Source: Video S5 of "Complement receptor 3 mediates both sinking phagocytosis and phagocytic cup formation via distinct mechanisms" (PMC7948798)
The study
The authors isolate resident peritoneal macrophages from wild-type or knockout mice, keep them overnight on fibronectin-coated channel slides, add human red blood cells coated with antibody and/or complement, and film the encounters live in 3D by spinning disk confocal microscopy at 37 °C.

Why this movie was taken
It is a wild-type reference for comparison with macrophages lacking the kinase Syk. The red cells carry only mouse IgG2b against human CD235a, which Fcγ receptors recognise; no complement was added. Green: macrophages, surface-labelled with Alexa Fluor 488 anti-F4/80 antibody. Red: red blood cell plasma membrane, stained with CellMask Orange. Single panel, a 3D reconstruction in perspective on a grid; the printed label reads 1 unit = 10.32 µm. It was made from 8 two-channel z-stacks, one every 15 s; no clock is printed, and the file has more distinct frames than time points, so frame-to-time mapping is unsure.

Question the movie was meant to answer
How do a wild-type macrophage and an IgG-coated red cell behave, and what shapes do they take, when they are in contact?

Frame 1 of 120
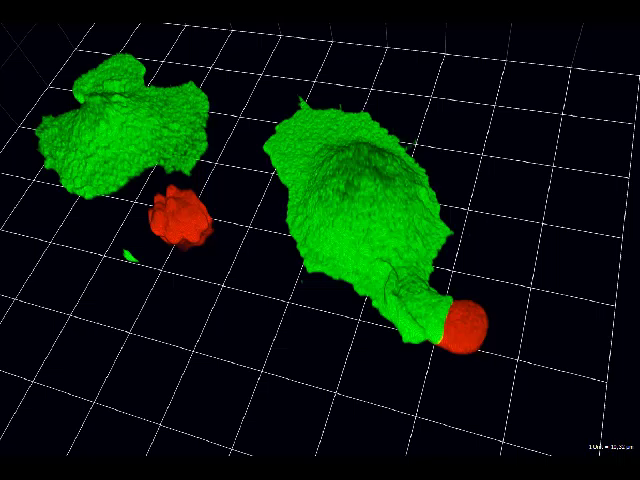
A resident peritoneal macrophage is already swallowing an antibody-coated red cell when the movie opens. The target carries mouse IgG2b bound to CD235a (glycophorin A), with its Fc ends facing outward for the macrophage's Fcγ receptors. From other work, clustered activating receptors are phosphorylated on their ITAMs by Src-family kinases and recruit Syk, which drives actin assembly. Membrane then advances around the target, receptor by receptor, until the cup closes. With no complement added, complement receptor 3 has no deposited iC3b to bind, so this wild-type encounter shows the Fcγ receptor route that Syk loss should disturb.

Both macrophages lie spread on fibronectin, thin at the edges and raised over the cell body, probably around the nucleus. The larger one has extended a folded, F4/80-labelled arm whose sleeve-like end fits closely around one side of the red cell, a partly formed phagocytic cup. The CellMask-stained part still outside is smooth and domed, which may mean that the grip is deforming this soft cell, though one frame cannot show it. The second red cell, which appears free near the other macrophage, is knobbly like an echinocyte, so red cell shape also varies without visible engulfment.

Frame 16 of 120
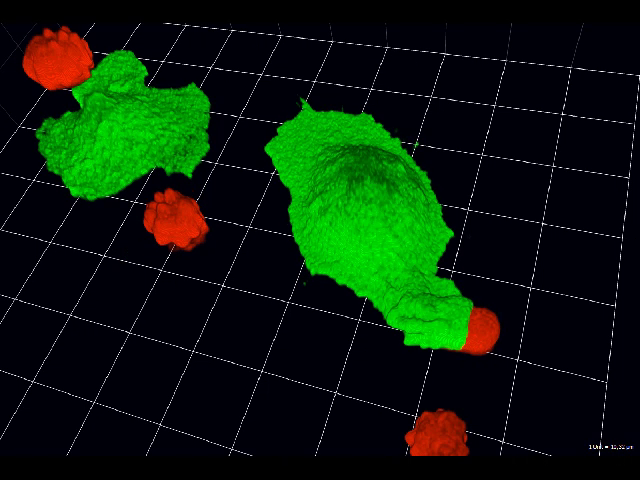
The macrophage is closing its phagocytic cup: the F4/80-labelled sleeve has advanced over the gripped red cell by roughly 2 to 2.5 µm, leaving a smaller exposed cap. This happens in a single step after a run of unchanged frames, so it is one 15 s interval. The arm behind the cup has broadened, and the red cell's tip has moved away from the macrophage body by about 1.4 µm. In what appears to be the same encounter shown in projection (the study's Video S4), the buried end moves less than half as far, so the soft red cell is being stretched as well as shifted. The macrophage is therefore covering its target by extending membrane rather than hauling it inward, as expected if Syk-dependent actin assembly pushes the rim forward while fresh Fcγ receptors engage IgG2b. The exposed cap is still smooth, and has narrowed from about 6 to 5 µm, perhaps because the rim squeezes it.

Two more red cells have entered the volume, probably by settling. One lies against or above a lobe of the smaller macrophage, though perspective leaves contact uncertain. Both are knobbly like the earlier free cell, which strengthens the link between smoothing and being gripped.

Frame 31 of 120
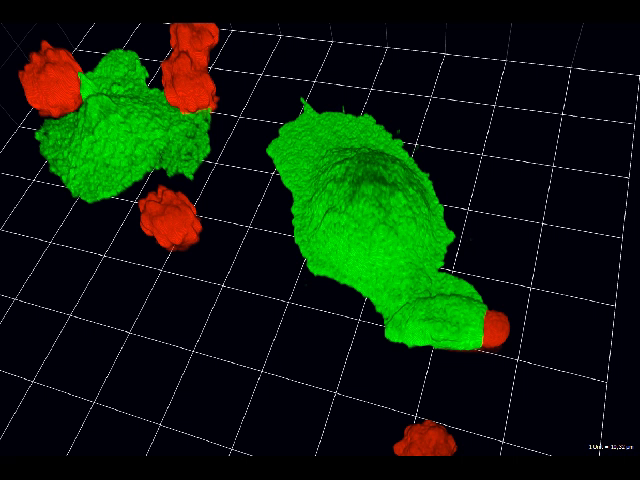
The macrophage continues to close its cup: the F4/80-labelled rim has advanced roughly 2 µm in another 15 s interval, leaving a smaller exposed cap. The red cell's tip has also moved outward, by about half as much as the rim. Video S4, apparently the same encounter in projection, shows the buried end moving less than the tip and the whole cell lengthening to about 12 µm, so the macrophage is stretching its target, not merely pushing it ahead. The cap has narrowed to about 4 µm, which would fit a contractile actomyosin rim squeezing a soft cell. A thin strip of red cell still shows under the sleeve's lower edge, reaching several µm behind the rim, so the underside may be covered later than the top, although axial blur could add to it. The sleeve is longer and its folds have smoothed, suggesting that wrinkled membrane is being spent as surface for the cup, perhaps with added membrane from exocytosis.

The smaller macrophage has raised a pointed fold that meets the red cell beside its lobe, possibly an early Fcγ receptor response. Two more red cells now overlie another lobe. All remain knobbly, so if these contacts are real, touch alone does not smooth the target; smoothing may require the tighter grip of a cup.

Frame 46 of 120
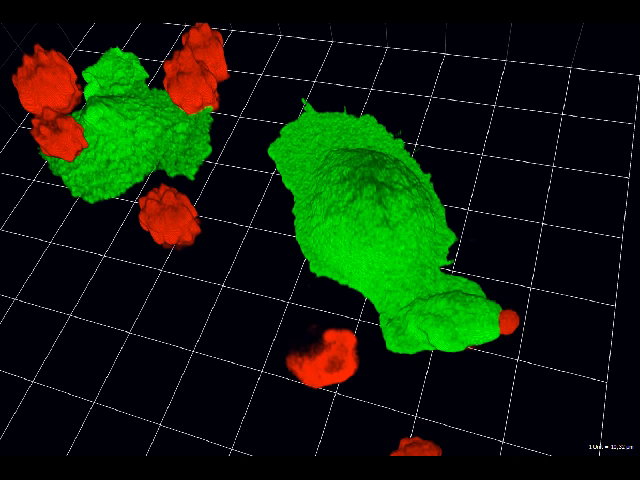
The macrophage is now narrowing the mouth of its phagocytic cup as well as advancing it, and a cap of red cell about 2.5 µm wide is still outside. The F4/80-labelled sleeve moved about 2 µm further, and its blunt end became a taper around a small, bead-like cap. The cap's tip moved outward by roughly half as much, so covering still outpaces displacement. The taper does not come from a rim simply following the target's far curve: the same distance behind the tip, the broad dome seen at the start was more than twice as wide. The red cell has itself been reshaped, which supports a constricting rim, probably actin-driven with myosin helping to draw it closed. Behind it the sleeve bulges over the enclosed red cell, with a crease separating it from the arm's base, and only a last speck of target shows beneath the lower edge.

The smaller macrophage's pointed fold is no longer visible and a gap now separates its lobe from the adjacent red cell, so that contact was probably brief and did not start a cup. Another knobbly red cell now overlies its margin. The incomplete-looking red cell near the arm is probably still settling, imaged partly outside the stack or while moving, rather than lysed.

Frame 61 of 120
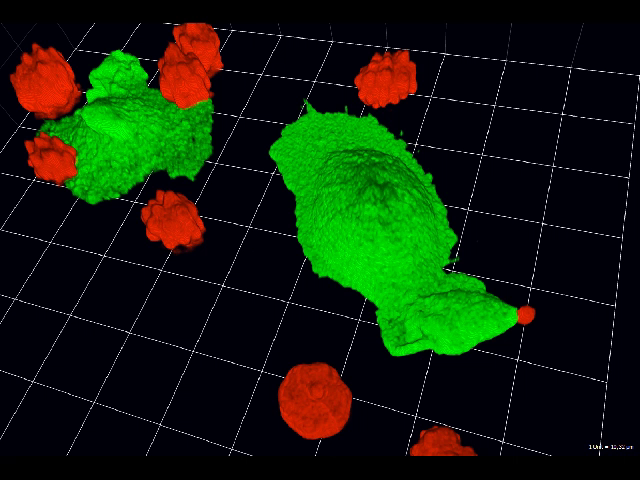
The macrophage is now constricting the mouth of its cup as well as extending it. The F4/80-labelled sleeve has drawn into a cone whose opening is narrower than the round bead of red cell beyond it. This strengthens the case for active squeezing. In other macrophages eating IgG-coated soft targets, a ring of actin protrusions constricts the target and myosin II contributes to late closure (PMC8585483), so a similar ring probably acts here. The rim and the bead's tip both moved outward by roughly 1 to 2 µm, so covering no longer clearly outpaces displacement. Video S4, apparently the same encounter in projection, shows a thread of red cell, at most about 1 µm thick, joining the bead to the enclosed part. The soft red cell is therefore drawn out to about 14 µm through a tight neck, and the strip beneath the sleeve is no longer visible. Folds at the arm's base have deepened, perhaps as membrane and contents shift forward.

The smaller macrophage has raised a smooth dorsal mound, possibly a ruffle, without enclosing a target. The incomplete-looking red cell has probably drifted away as an intact, smooth-edged disc; if its flat face is not stack truncation, smoothness does not require a cup.

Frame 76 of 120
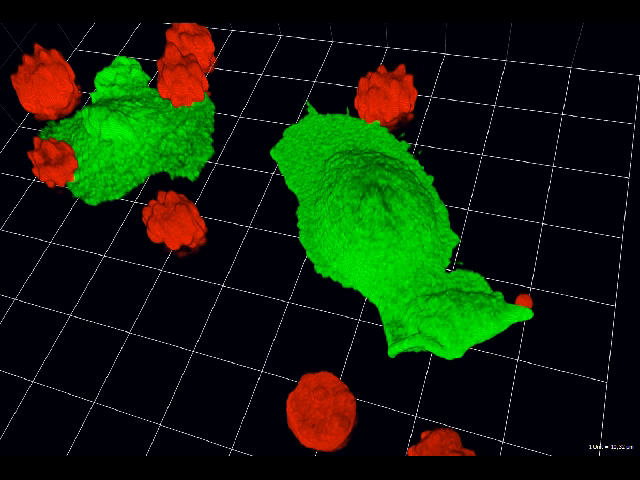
The macrophage has probably pinched off the last exposed piece of red cell and pushed one side of its cup past it. The F4/80-labelled tip extends about 1.5 µm further, while the bead, still round and roughly 2 µm across, no longer caps the mouth but sits beside the tip. The bead's outward movement has stopped, so this step is uneven closure rather than further axial stretching. In Video S4, apparently the same encounter in projection, the thread to the bead has gone, leaving a gap of more than 1 µm, and the larger part of the red cell ends in a rounded outline wholly under F4/80-labelled membrane. The cup has therefore probably tightened until the neck broke, biting the target in two much as in trogocytosis, although a thread too thin to resolve could remain. Actin-driven growth of one lip then probably left the bead to its side.

Another knobbly red cell has drifted against the larger macrophage's opposite margin, where no cup is visible yet. On the smaller macrophage, the dorsal mound has begun to spread and flatten, which fits a transient ruffle. The drifting disc now looks tilted and gently uneven, supporting an intact red cell.

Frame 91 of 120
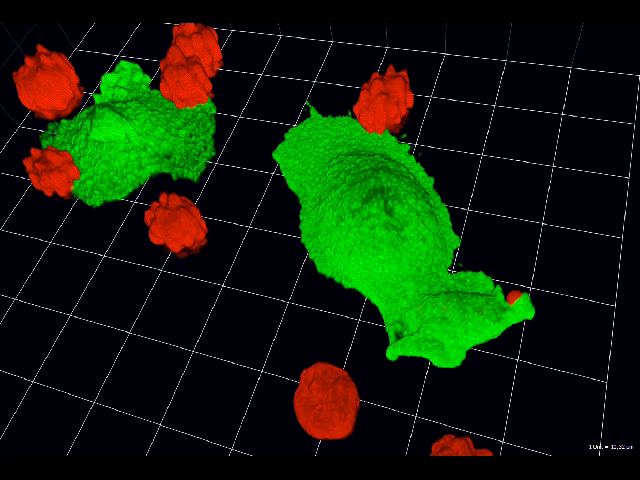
The macrophage has stopped lengthening its cup and is folding the lip around the last exposed piece of red cell. The F4/80-labelled tip has barely advanced, but it has thickened and now covers part of the bead, which has moved about 1 µm back toward the cell body. This reversal shows that the macrophage is holding the bead rather than letting it drift. Video S4, apparently the same encounter in projection, still shows no clear connection to the enclosed part, so the bead is probably a severed fragment held by fresh Fcγ receptor binding at the lip and drawn in as the lip folds, with an unresolved thread the less likely cause.

Faint CellMask patches now show through the sleeve, fitting red cell membrane close beneath a thin macrophage layer. The arm's side has spread into rounded lobes, probably actin-driven ruffling that continues while the mouth closes.

At the opposite margin, the knobbly red cell has turned and overlaps the macrophage more, suggesting firmer contact, yet no cup has risen. The smaller macrophage shows little change and still has no cup.

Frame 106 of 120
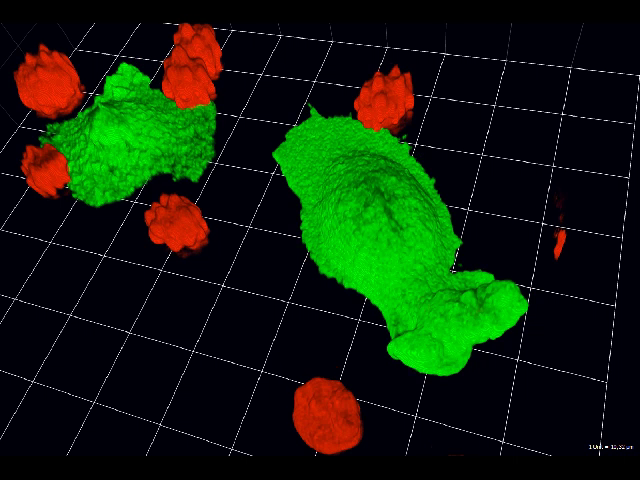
The macrophage appears to have finished covering its target. The last exposed bead has disappeared beneath F4/80-labelled membrane, and the thin, pointed lip has become a broad, rounded lobe that has pulled back slightly. This fits lips meeting and probably fusing over the fragment, with the rim's actin then relaxing, although neither a gap on the hidden side nor phagosome scission can be judged here. With 15 s steps, the bead vanished between about 90 and 105 s. Video S4, apparently the same encounter in projection, places the bead under this lobe beside the larger part of the red cell, so it was taken up and did not escape.

The CellMask patches in the sleeve have mostly faded, perhaps because the target has moved deeper or the overlying macrophage layer has thickened. In the projection the enclosed red cell has begun to shorten and widen, as expected when stretching stops. The arm's side has swollen into a smooth lobe, which there is a thin sheet with a folded, F4/80-bright edge, so continued ruffling is more likely than displaced contents.

A thin CellMask-stained sliver has appeared about 10 µm away, probably another red cell caught at the edge of the stack. The knobbly cell at the opposite margin still elicits no cup, and one beside the smaller macrophage now overlaps it less, suggesting weak contact.

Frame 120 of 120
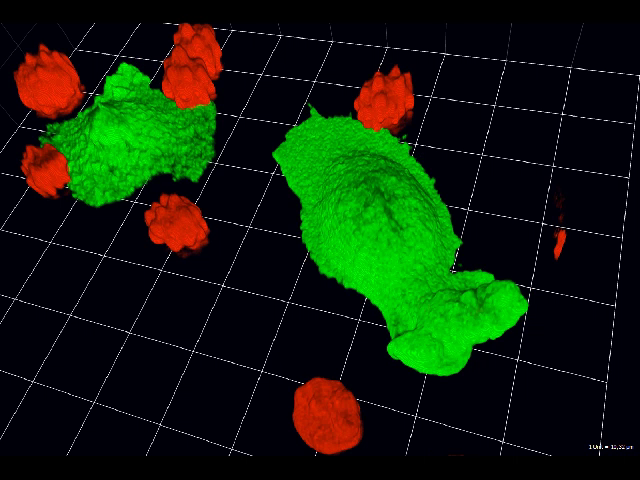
Neither the macrophages nor the red cells change, because this is the eighth and last z-stack held on screen. The stillness therefore does not show that the cup has stayed sealed, that ruffling has stopped, or that the neighbouring red cells are stably bound.

The movie ends with the larger macrophage's target hidden under F4/80-labelled membrane. Seven steps between eight stacks support the earlier estimate of about 105 s for the visible part of engulfment, though the cup was already partly formed at the start. Over that time the macrophage extended a sleeve, narrowed its mouth around a smooth bead of red cell that it probably pinched off, then folded a lip over the bead. This fits Fcγ receptor signalling driving actin protrusion and probably contraction, but neither actin nor Syk activity was imaged. Knobbly red cells at both macrophages' margins remain uncovered, so apparent contact did not lead to engulfment within this short recording.

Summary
IgG2b on the red cell engages the macrophage's Fcγ receptors. From other work, Syk-dependent signalling then drives actin assembly that pushes membrane around the target. At 0 s (15 s per shape change) the larger macrophage already holds a red cell in an F4/80-labelled, sleeve-like cup. The rim then advances about 2 µm per step while the exposed cap narrows from about 6 µm at 0 s to 4 µm at 30 s. By 60 s the sleeve is a cone whose mouth is narrower than the 2 µm bead of red cell outside, which supports constriction as well as protrusion. Around 75 to 90 s the macrophage pushes one lip past the bead and folds it over, while the bead moves back toward the cell body. By about 105 s no bead is exposed and the arm's end is broad and rounded. Video S4 appears to show the same encounter in projection: the red cell is stretched from about 11 to 14 µm, the thread to the bead is gone by 75 s, and both pieces end up under macrophage membrane. Knobbly red cells that settle at both macrophages' margins, and one apparently free disc, remain uncovered.

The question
The movie answers this well for one encounter. The wild-type macrophage extends a close-fitting sleeve outward over the IgG-coated red cell (frames 1 to 31), tapers and narrows its mouth (46 to 61), then folds a lip over the remainder (76 to 106). The red cell changes from a broad smooth dome to a stretched body with a small round bead, which is too narrow to be the original dome merely covered up. Other apparent contacts (31 to 120) leave red cells knobbly and uncovered. First contact precedes the movie, the enclosed part is hidden in this view, and only one engulfment is seen. Syk's role is untested here; in the study's Syk-knockout recording (Video S7), red cells touching macrophages stay uncovered over 40 stacks, about 10 min.

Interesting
First, the larger macrophage narrows the cup mouth behind a rounder bead (frame 61) and then probably bites it off (frame 76), yet swallows both parts. This could mean a contractile actomyosin rim. From other work, actin protrusions constrict IgG-coated targets and myosin II contributes to closure (PMC8585483), and low target tension favours biting over whole engulfment (PMC12716991). I am confident of squeezing and moderately confident of severing. Image F-actin and myosin II, inhibit myosin, and follow a cytosolic red cell dye to see whether the pieces separate.

Second, both macrophages leave apparently touching red cells uncovered, for up to about 75 s in this movie. Slow signalling probably explains part of this: in Video S6, apparently the same field later, the smaller macrophage raises a cup around the nearer red cell on its lobe, the cell loses its knobs, and both cells there are swallowed in turn. Other neighbours stay uncovered, perhaps from weak contact or low IgG density. Measure IgG per red cell, image Syk recruitment, and time each contact.

Third, the macrophage's arm swells into rounded lobes beside the cup (frames 91 to 120). In Video S4 these are thin sheets with folded edges, near round F4/80-bounded vacuoles at the cup's base, so ruffling, possibly with macropinocytosis, is more likely than displaced contents. The cause is still a guess. Add fluid-phase dextran, image actin, and take optical sections through the arm.

